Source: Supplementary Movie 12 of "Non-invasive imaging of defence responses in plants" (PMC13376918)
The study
The authors engineer plants that glow by themselves, using the fungal bioluminescence pathway, so that light output reports signalling by the defence hormones salicylic acid or jasmonic acid. They film the plants with consumer cameras, without added substrate, during development, wounding, and pathogen or pest attack.

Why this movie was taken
It is the whitefly test of the salicylic acid reporter. A leaf of a 4-week-old Nicotiana benthamiana plant is filmed after greenhouse whiteflies (Trialeurodes vaporariorum) were released onto it; the methods give 100 insects per plant, kept in under a glass fish tank. Luciferase (nnLuz) is driven by the Arabidopsis WRKY70 promoter, which salicylic acid activates and jasmonates repress; the other pathway genes are always on. Light can also depend on tissue metabolism. Single panel, false colour: black/blue is dim, yellow/white bright (bar 0 to 1008, units not given). Exposure 30 s, one image every 30 min, about 7 days; a clock in hours is printed lower right. No spatial scale given. Companion movies show needle wounding, whitefly extract and other reporter lines.

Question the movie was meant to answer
Does luminescence of the salicylic acid reporter change during whitefly infestation, and if so when and where?

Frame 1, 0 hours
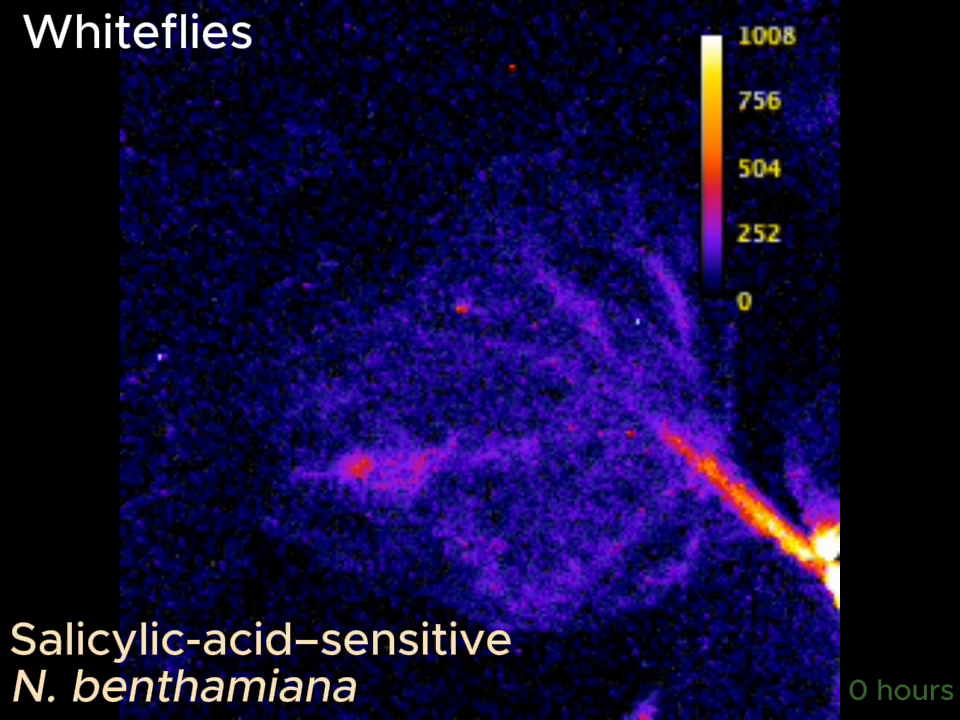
This Nicotiana benthamiana leaf makes its own light. Its cells constitutively convert caffeic acid into fungal luciferin, while WRKY70 promoter activity sets how much luciferase is there to oxidise it. In Arabidopsis, salicylic acid raises WRKY70 expression largely through the co-activator NPR1, and jasmonate signalling lowers it, so the glow should report the balance between the two. Brightness also depends on caffeic acid, NADPH and oxygen, so metabolically active tissue can shine more without any defence signal.

Whiteflies thread their stylets between cells to reach phloem sap, causing little tearing. In other plants, whitefly feeding often induces salicylic acid responses and dampens jasmonate ones. The experiment asks whether that happens here, and whether it stays at feeding sites or spreads.

At 0 hours the blade is near its baseline: most of it is barely above background, with faintly stronger signal along some veins. The petiole is much brighter, and the tissue at its base saturates the scale, probably reflecting dense, active vascular and young shoot tissue. One patch in the distal blade already exceeds its surroundings. It could be prior damage, local metabolism or very early feeding; no insects are discernible, so this frame cannot assign it to whiteflies.

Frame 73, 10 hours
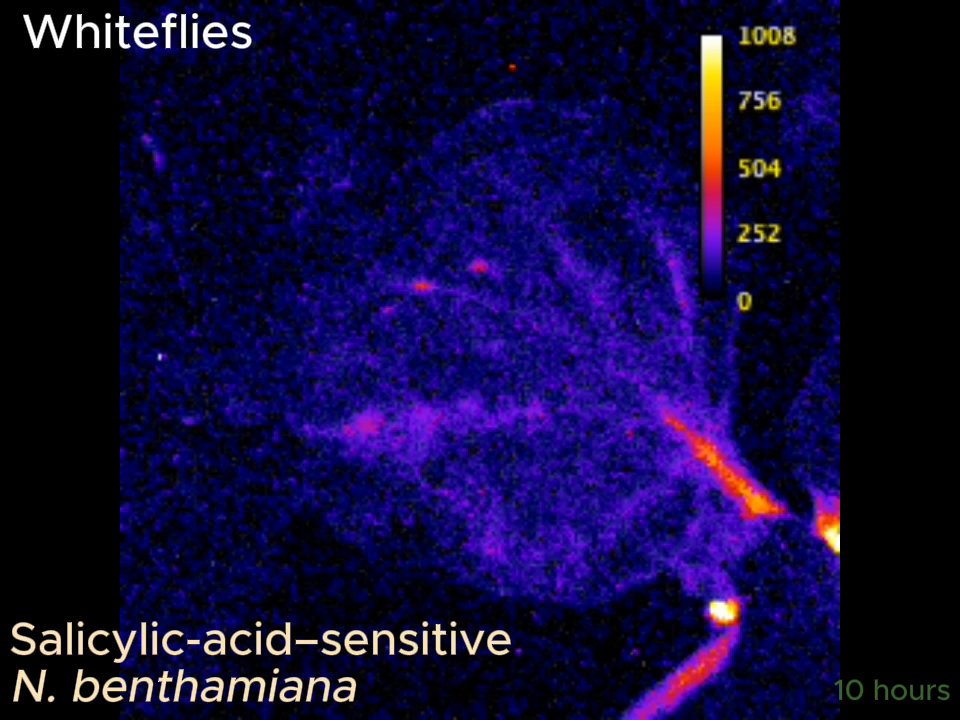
Over the first 10 hours the leaf shows no broad salicylic acid response: the blade stays close to its starting level, so any early whitefly probing has not detectably raised WRKY70 promoter output leaf-wide. The distal patch that was bright at the start has faded into the vein-associated glow around it, which fits a waning earlier disturbance or falling local metabolism better than a growing defence response.

A small focus nearer the upper margin persists and travels with the blade as the leaf shifts position. A second focus beside it, with a faint vein-like line, is distinct only now. It could be local feeding, slight injury or a transient, and needs to persist before it counts as induction.

The petiole's bright base disappeared early and abruptly, probably because a neighbouring leaf swung across it. That leaf brings its own bright petiole and an intense spot at the bend, so neither change should be read as hormone signalling spreading or shutting down.

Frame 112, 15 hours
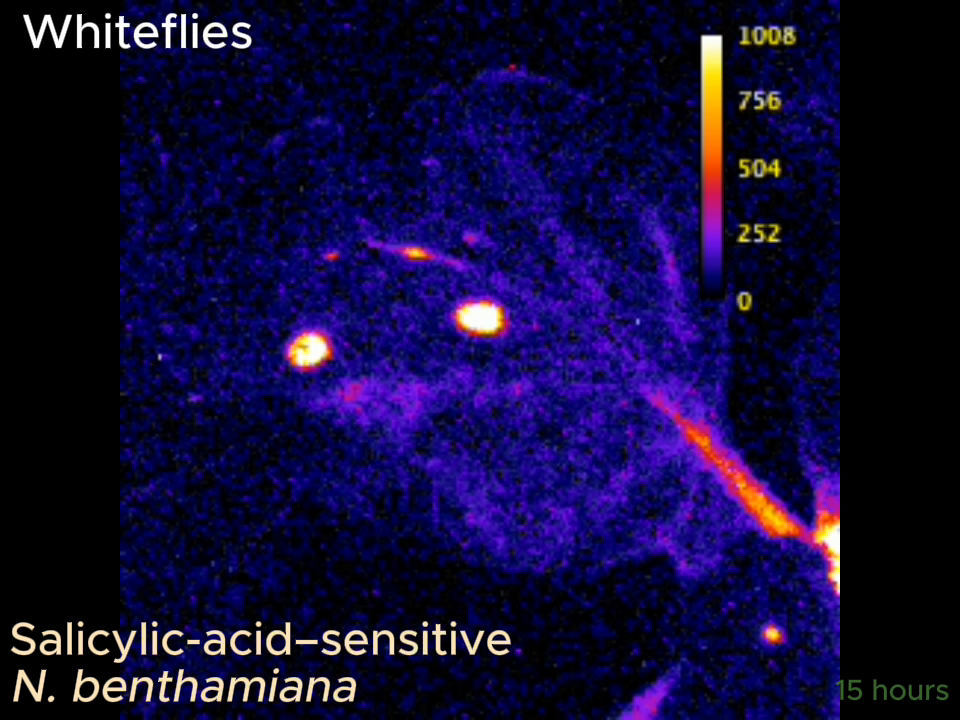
The leaf now mounts an intense, strictly local response. Two sites that were unremarkable at 10 hours, first one in mid-blade and then one near the distal edge, rise past the top of the scale within a few hours. The mid-blade site starts as two adjacent points that merge as they enlarge. This gradual outward growth suggests surrounding cells are switching on WRKY70-driven luciferase in turn, probably as salicylic acid and reactive oxygen build up around a feeding or injury site, though saturation may exaggerate the spread. The rest of the blade stays at baseline, so no leaf-wide induction is visible.

With many whiteflies released, so few foci suggest that ordinary probing is not enough. Clustered feeding, local cell death or a microbe in a wound could explain them. In companion movies of this reporter, plain needle wounds give only a few weak foci, whereas needles dipped in whitefly extract give strong compact foci after a similar delay, so insect material is a better candidate than tearing alone. Honeydew is another: dripped on undamaged tomato leaves it raises salicylic acid (PMC4303718).

The focus on the vein-like line has persisted and brightened along the line, strengthening the case for induction; its neighbour has faded. The neighbouring leaf's abrupt loss of its bend spot fits movement, while a small new focus brightens gradually beneath the blade.

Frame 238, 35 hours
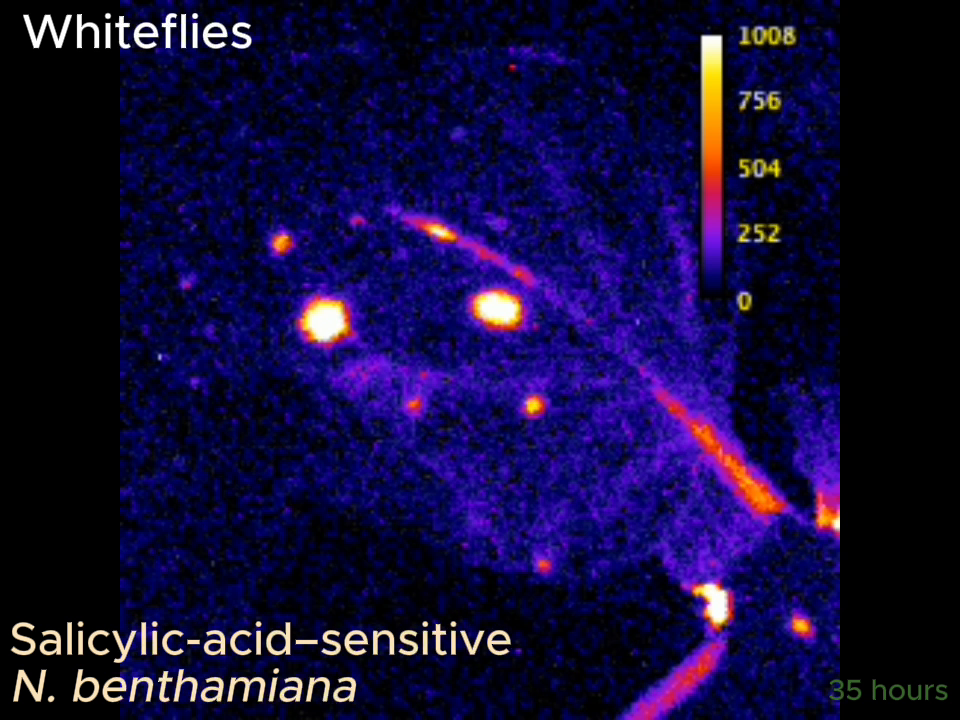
The leaf keeps starting new, independent local responses, while its two intense sites reach a limit. Both sites first grow further, the distal one by about half in area and the mid-blade one by about a quarter, until roughly 20 hours. They then hold their size, so WRKY70 induction is no longer visibly recruiting surrounding cells. Saturation hides whether output inside still changes.

Smaller foci light up one after another: one in the lower blade by 20 hours, a fainter one distal to it, one at the lower margin, and finally one near the distal edge. Most persist without growing as large. Their scattered positions and staggered onset, over a blade that stays near baseline, fit separate feeding or injury events better than a travelling signal, and weaken my suggestion that ordinary probing is insufficient.

The vein-like line lengthens toward the petiole and aligns with it, so it is probably the midrib; vascular induction or leaf tilt could explain this. The neighbouring leaf's bend spot returns abruptly at about 25 hours, supporting movement as the cause of its loss.

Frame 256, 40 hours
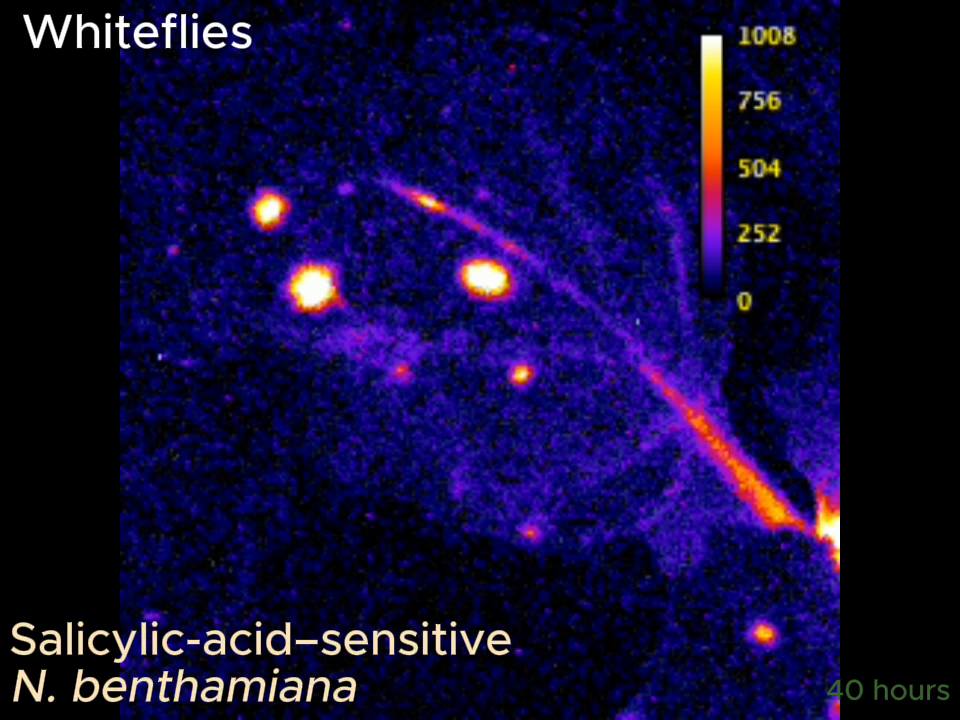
The leaf now escalates one of its small local responses while holding the others back. The recent focus near the distal edge brightens and widens steadily until its centre saturates, joining the two older strong sites, which keep their size. The lower-blade focus hardly changes, and the weaker ones distal to it and at the lower margin dim slightly. Such different fates suggest that a site must pass a threshold before salicylic acid production reinforces itself and recruits neighbouring cells to drive WRKY70. In other plants, salicylic acid signalling does amplify itself this way. Longer feeding, more insects or local cell death at that spot could equally explain it.

The rest of the blade stays near baseline, so three saturated sites still evoke no leaf-wide response. The midrib is now traceable to the petiole, probably because the leaf is rising and presenting it differently. The neighbouring leaf's bend spot disappears as its petiole withdraws, about a day after its earlier loss, suggesting daily leaf movement.

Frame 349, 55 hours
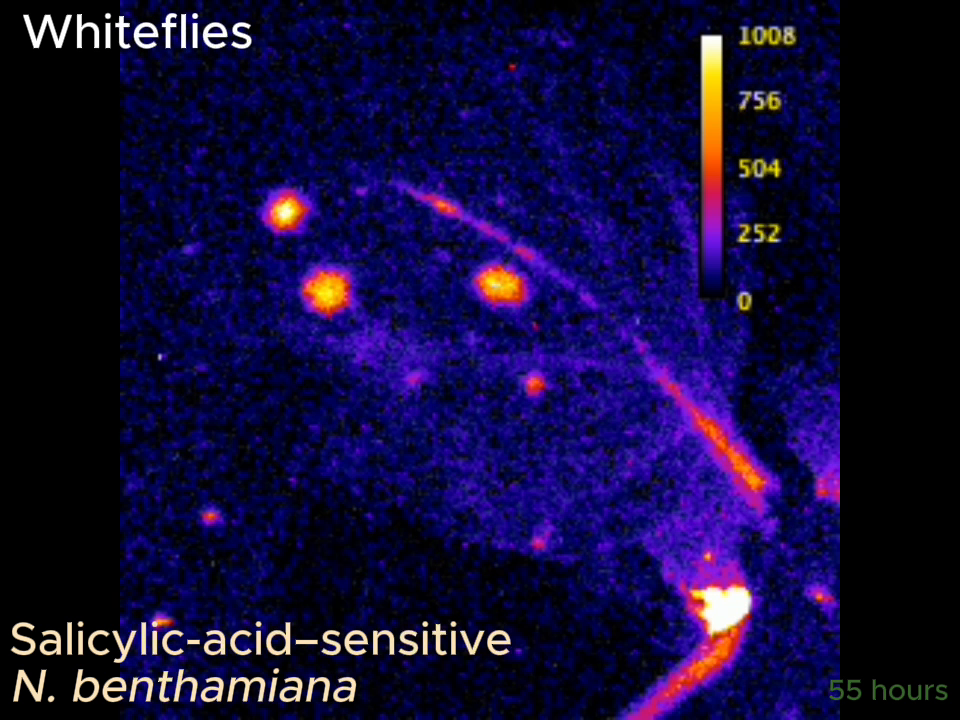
The leaf's strong local responses turn from growth to waning. The newest distal-edge site first enlarges by about another quarter, until 45 hours, then holds. The mid-blade site and the larger distal site meanwhile fall below saturation, and the newest follows later and stays brightest. This roughly matches their order of onset, as if each site runs a pulse of WRKY70 induction that fades as salicylic acid signalling subsides and luciferase turns over. The two older sites shrink little and no spreading front is seen, so cells are dimming in place rather than passing the response outward. No dark centre is resolved, which argues against a large dead core, though cell death or exhaustion could still contribute.

The smaller blade foci and the upper midrib dim too, so part of the decline may be a wider drop in metabolism or luciferin supply. An infested leaf with constitutive luciferase, in a companion movie, also loses light over these hours. The blade remains near baseline.

New activity is limited to small foci on tissue beyond the blade's lower edge. The neighbouring leaf's bend spot returns abruptly, a little over a day after its last return, supporting daily movement; this leaf's bright petiole base is then lost from view, probably covered.

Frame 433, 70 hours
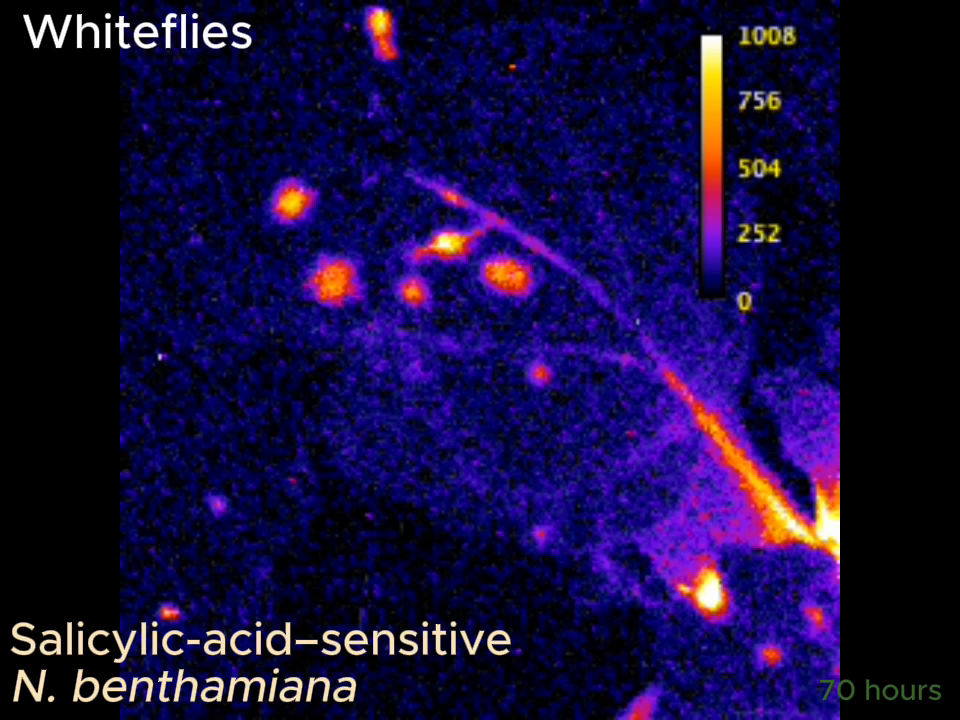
The leaf can still mount strong new responses, so the fading of its older sites looks partly local. It has not run out of luciferin or energy, although a partial leaf-wide decline cannot be excluded: in the companion infested leaf with constitutive luciferase, light also falls over these hours. The three older sites keep dimming in place, while a new focus arises between the mid-blade site and the midrib, brightens steadily and nears saturation.

Unlike the rounded older foci, this one stretches along a side vein that joins the midrib. Cells along the vein are probably raising WRKY70-driven luciferase as salicylic acid or a related signal moves locally. Phloem feeding would suit that position, but vein injury or microbes could too. The midrib shows no matching rise where they join, so spread appears limited.

A second focus soon follows just distal to it. Another, nearly as intense as the vein site, rises within a few hours beyond the midrib's far side, possibly on another leaf. Near the petiole, a faint point brightens and widens steadily to saturation in about six hours, so it is a genuine response; it drifts with neighbouring foci, placing it on moving tissue. That movement re-exposes the bright petiole base.

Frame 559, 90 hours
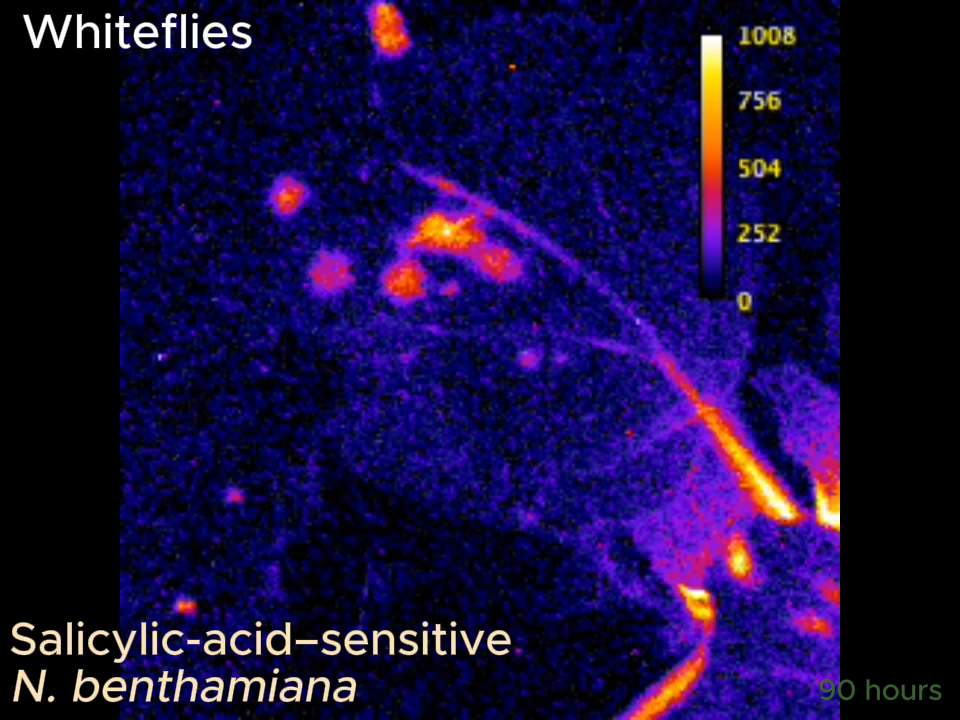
The newest local responses now peak, and the side-vein response widens. The focus distal to the side vein brightens and enlarges by about 75 hours, then dims by 90, supporting the idea that each site runs a limited pulse of WRKY70 induction. Along the vein, the bright centre stays within a tenth of its peak while its flanks roughly double in brightness, turning a streak into a broad patch. Cells around the vein are therefore probably still switching on luciferase while the first responders are only starting to decline, so the response leaves the vein but travels only a short way.

The patch reaches the mid-blade site, which keeps dimming with the other older sites. Its cells may be temporarily unresponsive, depleted or damaged, or the incoming signal may be too weak. A small focus between these sites persists, but the midrib still shows no matching rise and the wider blade stays near baseline.

The intense focus near the petiole drifts and weakens. Leaf movement probably hides the petiole's base and re-exposes the neighbouring leaf's bend, whose brief brightening is therefore not clear evidence of induction.

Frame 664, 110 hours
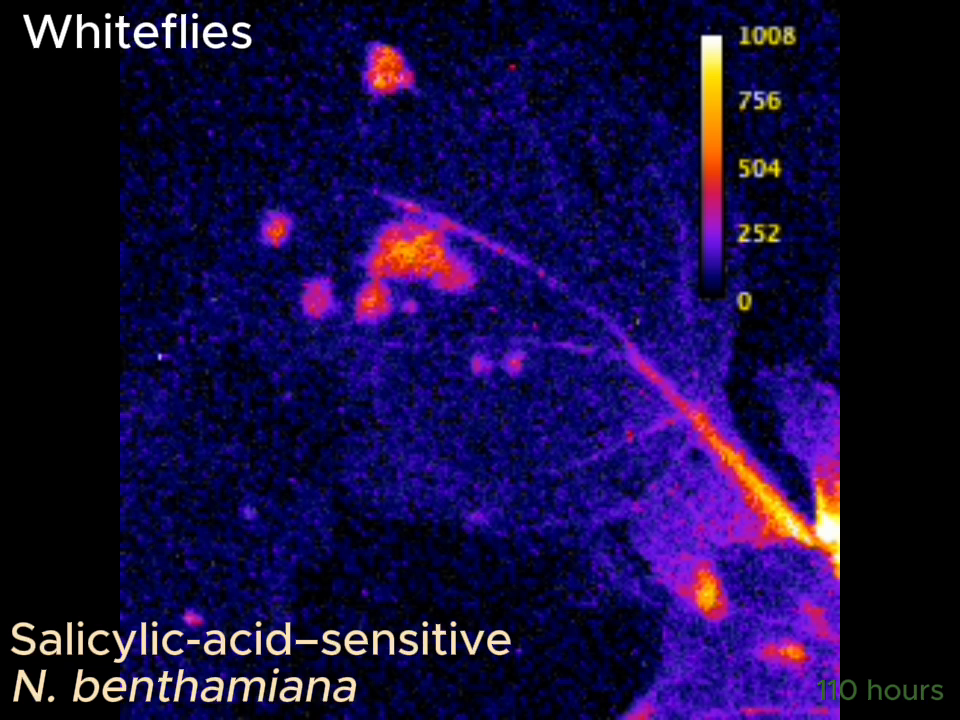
The leaf's side-vein response flattens. Its bright centre falls by about a third near 95 hours, rebounds near 100 and then eases again, while the flanks hold and the patch's outer zone creeps out slightly until 105. This leaves a broad, more uniform patch joined to the mid-blade site and touching the focus distal to it. Cells recruited later are probably still making WRKY70-driven luciferase as the first responders decline; the dip and rebound more probably reflect leaf angle or metabolism than a second induction. Some of this closeness may come from the leaf tilting. The patch now meets the midrib, yet the midrib shows no sustained brightening beyond the contact, so a strong signal is not visibly exported.

The older sites fade until roughly 95 to 100 hours, then largely level off. My limited-pulse idea therefore needs a long, low tail, perhaps from continued feeding, residual salicylic acid or stable luciferase.

A new focus beside the lower-blade one matches it by about 95 hours and stays small, so fresh local induction continues. The focus beyond the midrib drifts with the blade, making this leaf its likelier location. The neighbouring bend disappears and the petiole base reappears, consistent with movement.

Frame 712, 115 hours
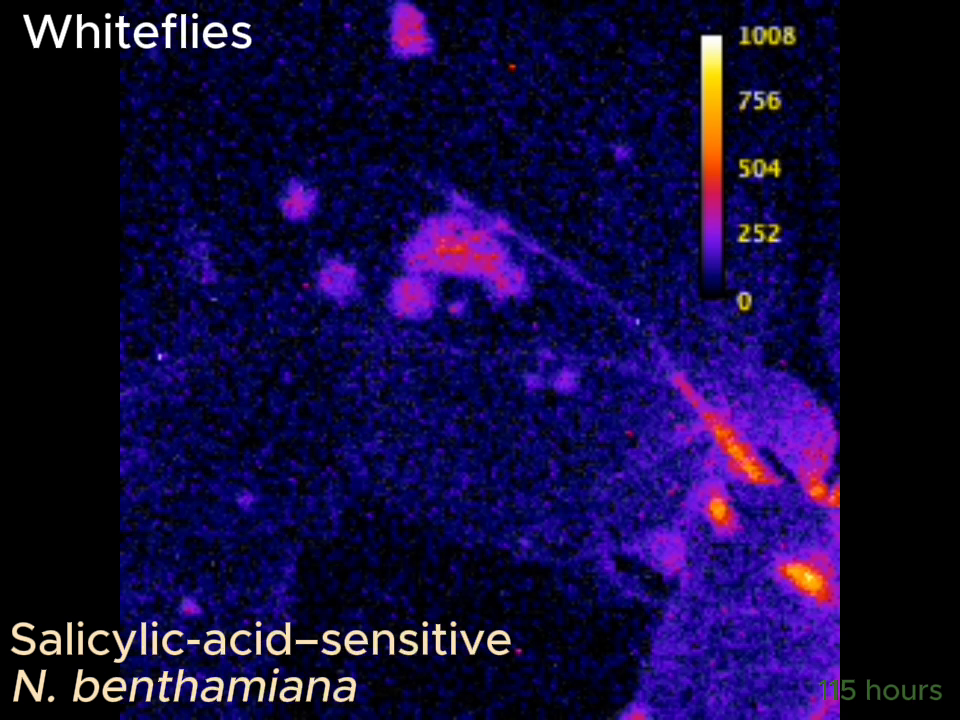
The blade's responses now decline together: the side-vein patch, the older sites, the paired lower foci and the focus beyond the midrib all lose light steadily. The levelling I described at 110 hours was therefore only a pause. Sites of such different ages fading at once suggests a shared cause, such as lower metabolism, luciferin supply or salicylic acid tone in this leaf, added to each site's own pulse. The patch dims at its centre and flanks without advancing, so it has stopped recruiting cells. The final drop coincides with a sudden leaf shift and blurrier foci, so movement probably exaggerates it.

The plant as a whole is not exhausted: on tissue below the petiole, one focus brightens to near saturation and remains intense while the blade fades. The petiole stays bright until neighbouring tissue appears to cover its base. The focus beyond the midrib again moves with the blade, supporting its place on this leaf. A faint new spot on that side needs to persist before it counts as induction.

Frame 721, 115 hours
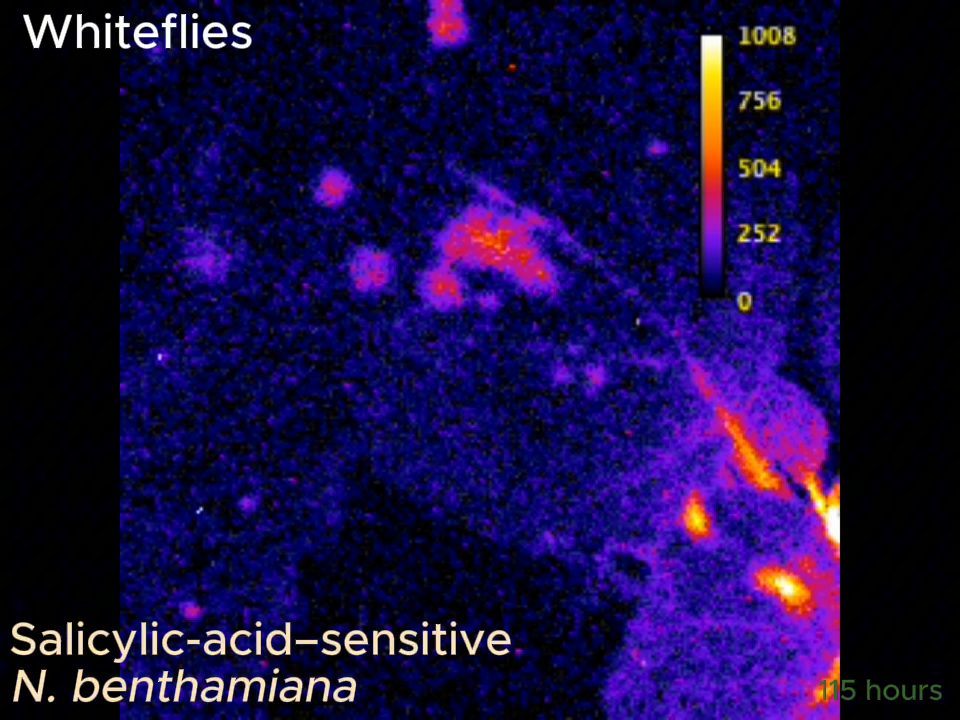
The leaf's older responses partly recover together while the clock still reads 115 hours. The side-vein patch regains a bright centre, and the mid-blade site and a distal focus brighten slightly, without visible outward growth. Much of this gain comes early, as the blade swings back, so leaf angle or focus probably explains more of it than fresh WRKY70 induction. The shared decline I described was therefore probably overstated. A daily change in metabolism could add to both, but these frames cannot separate it.

The focus beyond the midrib moves with the patch, confirming that they share a blade. The faint spot on that side also persists and travels along, so it is real leaf signal, though still too weak to call induction. The paired lower foci barely change, so the gain is not uniform. Beyond the distal sites, a faint diffuse patch comes into view within about an hour. Its sudden arrival and blur fit tissue moving into view rather than a new response.

Below the petiole, the intense focus stays near saturation while its tissue drifts the opposite way. A saturated area by the petiole base appears late and abruptly, consistent with movement uncovering bright tissue.

